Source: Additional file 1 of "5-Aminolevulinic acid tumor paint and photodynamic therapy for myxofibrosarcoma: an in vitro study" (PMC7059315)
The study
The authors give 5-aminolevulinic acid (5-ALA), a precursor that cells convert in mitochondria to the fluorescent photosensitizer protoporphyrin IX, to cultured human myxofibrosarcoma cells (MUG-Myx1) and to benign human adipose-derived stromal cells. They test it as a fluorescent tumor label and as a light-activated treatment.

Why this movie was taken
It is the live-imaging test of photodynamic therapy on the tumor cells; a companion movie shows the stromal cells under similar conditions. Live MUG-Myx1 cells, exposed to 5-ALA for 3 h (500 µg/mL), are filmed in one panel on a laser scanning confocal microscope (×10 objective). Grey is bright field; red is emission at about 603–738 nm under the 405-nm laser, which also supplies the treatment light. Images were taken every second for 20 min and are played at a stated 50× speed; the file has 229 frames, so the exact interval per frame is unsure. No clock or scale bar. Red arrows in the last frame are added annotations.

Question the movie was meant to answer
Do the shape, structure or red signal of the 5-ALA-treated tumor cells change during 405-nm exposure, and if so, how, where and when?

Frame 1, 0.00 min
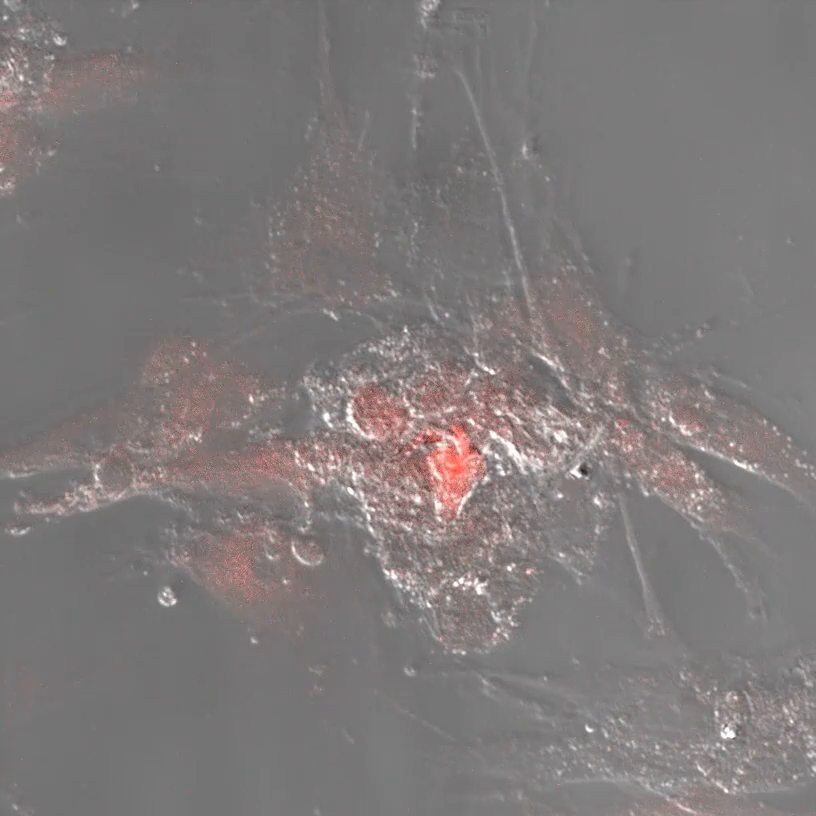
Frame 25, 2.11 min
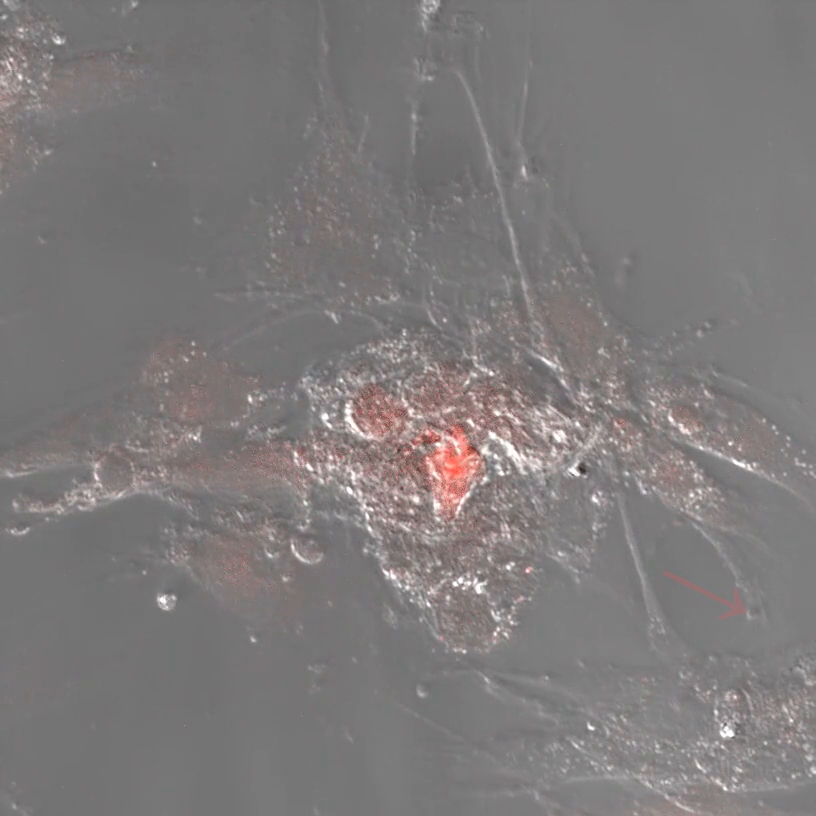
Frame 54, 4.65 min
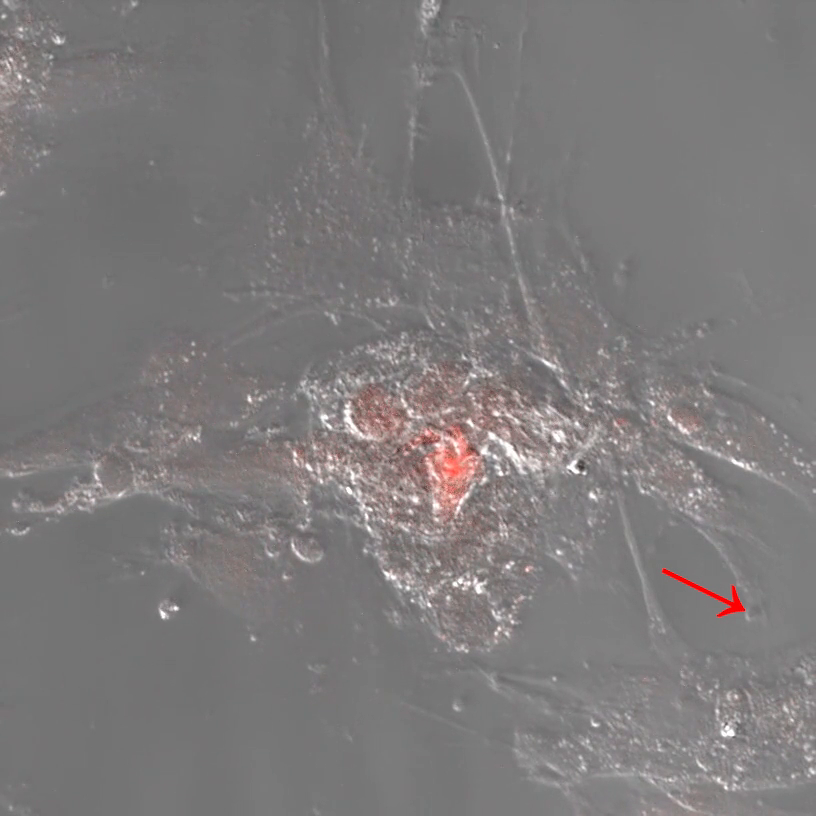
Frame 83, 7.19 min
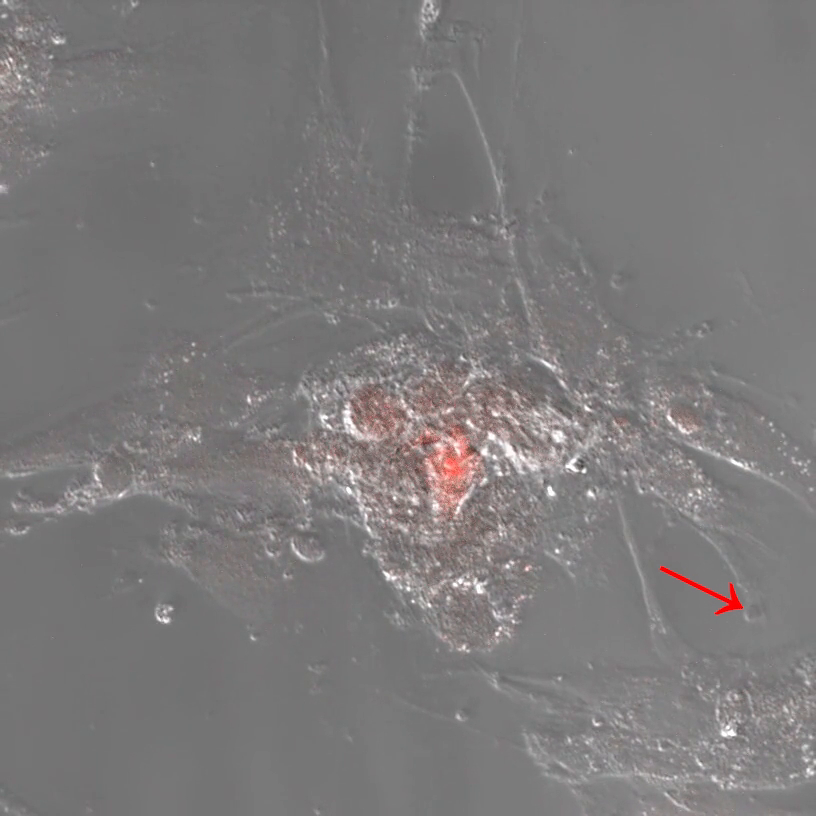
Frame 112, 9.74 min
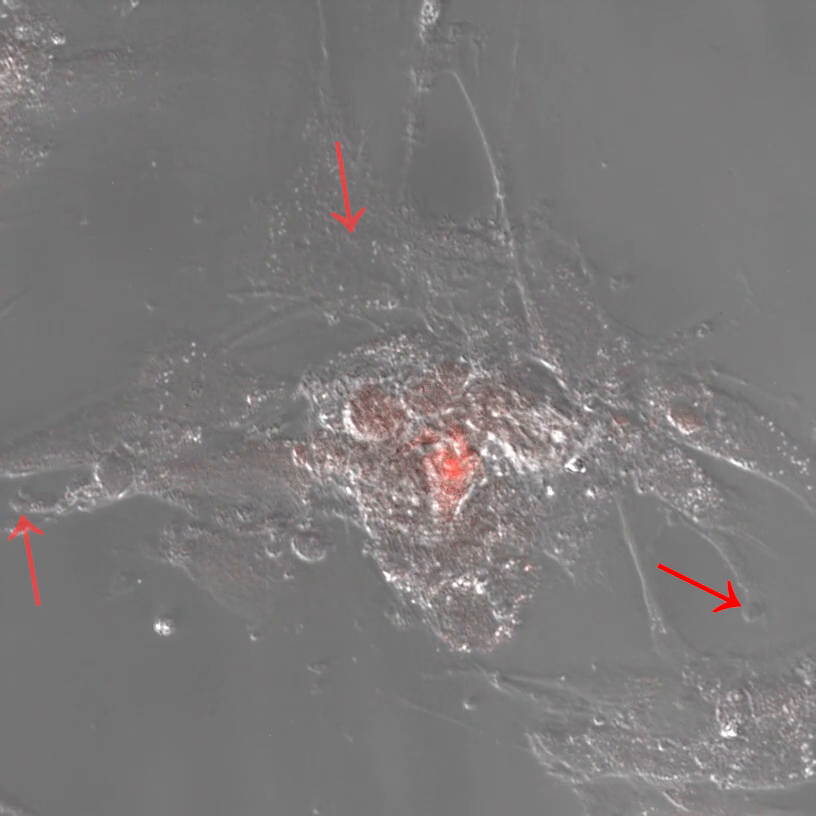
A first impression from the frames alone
The central body keeps about two thirds of its signal while spread cells lose most of theirs under the same light. Seen: spread cells lose about 80% by 7 min, while the folded body loses about a third over 20 min (a minimum, because display saturation hides early loss). Known: PpIX photobleaching depends strongly on oxygen and on binding environment. Inferred: this may be oxygen-starved PpIX in a thick mass, aggregated PpIX, a deeper-red-emitting photoproduct, or autofluorescence of a dying cell. If oxygen limits bleaching, it also limits killing, so the cells that glow longest could be the least treated.

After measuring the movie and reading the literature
One whole central clump resists fading
Under the same violet light, one rough clump of treated tumor cells keeps about half of its red glow for 20 minutes while most nearby smooth, spread cells lose 87 to 94 percent, and why the clump resists is not known.

What cannot be tested comes first: there is no spectrum, lifetime, viability dye, oxygen control or ALA-free clump on this microscope, and only one clump in one movie. The cause is open.

The contrast itself is real. At 7 min all 5 sampled clump regions keep 61-71% of their red signal, and all 12 sampled regions outside keep less. The outside cells are not uniform: 8 of 12 keep 15-31%, while 4 of 12 keep 42-58%. By the end unsaturated clump regions hold about half and most arrow-free spread regions 6-13%. The reader's 'two thirds' for the folded core is inflated by clipping; its unclipped pixels keep 55%. The core is only the brightest part of a clump that resists throughout.

Initial brightness does not explain it. Pixels starting equally bright keep 62-70% inside and 24-31% outside, which a black-level cut or gamma would not produce.

The reader suggested oxygen starvation. In the lower lobe, which borders bare substrate, the outer 2 um keeps 70%, as much as the inside; the left side is flat too. But the upper and right sides rise from 50-54% at the edge to 66-67% inside, and depth correlates weakly with retention over the clump (rho 0.23). Overlapping spread cells could cause those two gradients, or oxygen could. I therefore no longer say that the whole rim resists, and oxygen stays a live rival.

The clump's decay falls early and then slows, like the spread-cell curve plus a slowly declining remainder. Among the 12 outside regions rougher ones fade less (rho 0.78), yet within the clump texture predicts nothing (rho -0.04), and texture may simply stand for thickness. The clump moves slightly less than equally textured surroundings, but outside it stillness does not go with retention. That it was dead beforehand is thus only a guess. Autofluorescence alone is unlikely: the paper's untreated tumor pellets give about 1% of the treated signal, measured on another instrument.

The stromal movie has no such clump. Its dim cells fade with time constants of 1.9-4.3 min, near the 2.7-3.1 min of spread tumor cells, and the paper reports them undamaged, so fading need not mean death.

The paper shows the contrast in Fig. 5 without comment. Slowly bleaching PpIX photoproduct is known (PMC10185104), as is a different red porphyrin in necrotic tumor (PMC8471361). What remains is one new case of a known kind. Whether the longest-glowing cells were the least treated is untested.

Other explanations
(1) Less oxygen in a thick mass, slowing bleaching: about 25%. For: retention rises with depth on the upper and right sides and weakly overall; oxygen effects on PpIX bleaching are reported but disputed (PMC10185104). Against: no gradient on the one side bordered by bare substrate, or on the left side. A uniform deficit is not excluded. (2) Lower light dose in the clump (focus, scatter, thickness): about 13%. For: dose unmeasured, and texture may stand for thickness. Against: the dim lower lobe keeps as much as brighter parts; lower dose alone would give one slower curve, not an early plateau. (3) Dye leaks out of damaged spread cells but not from the clump: about 9%. Against: stromal cells, reported undamaged, fade at similar rates, though laser settings may differ. (4) Autofluorescence of a compact mass: about 5%. For: the untreated tumor pellet glows faintly and unevenly (Fig. 2). Against: its corrected signal is 0.53 against 46.31 units treated, about 1% (Fig. 3), on another microscope and filter. (5) Display artefact: about 8%. Clipping inflates the core but not matched unsaturated pixels; red excess does not follow grey level in the rough lobe (slope -0.02).

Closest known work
Nearest opened: PMC10185104 (passages). Same: PpIX bleaches to photoproduct, the photoproduct bleaches more slowly than PpIX at 410 nm, and bleaching depends on local environment and perhaps oxygen. Differs: solution, pellets and tissue, no comparison of neighbouring live cells. PMC8471361 (passages): necrotic tumor after 5-ALA holds uroporphyrin I, 620 nm, growing under 405 nm while viable tumor bleaches; differs: tissue, and the signal rises there while here it falls. PMC2364128 (passages): ALA spheroids, distribution and oxygen; no bleaching comparison in the passages read. PMC12688037 (passages): photoproduct rises with bleaching and killing; it cites Dysart and Patterson 2006 on well-oxygenated and hypoxic cells, which was not opened. PMC10305241 (search abstract only): dye aggregates that neither bleach nor act. Left as new: only the within-field contrast for one clump at matched brightness, including its free rim.

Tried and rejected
The earlier claim that the whole rim resists equally is withdrawn: a hand outline of the whole clump shows a fall at the upper and right edges, as the automatic outline had (which missed the lower lobe). The earlier use of stillness as a sign of death is reduced, because outside tiles show no link between stillness and retention at matched texture. All-frame array ran out of memory, redone in a check. End values for the upper-left and top cells dropped because arrows enter the boxes. The first texture correlation included part of the clump; replaced by checks. The stromal zero plateau is limited by compressed colour and was not used. Nine literature searches found no cell-by-cell PpIX bleaching map of this kind, but many such papers lie outside the searchable set.

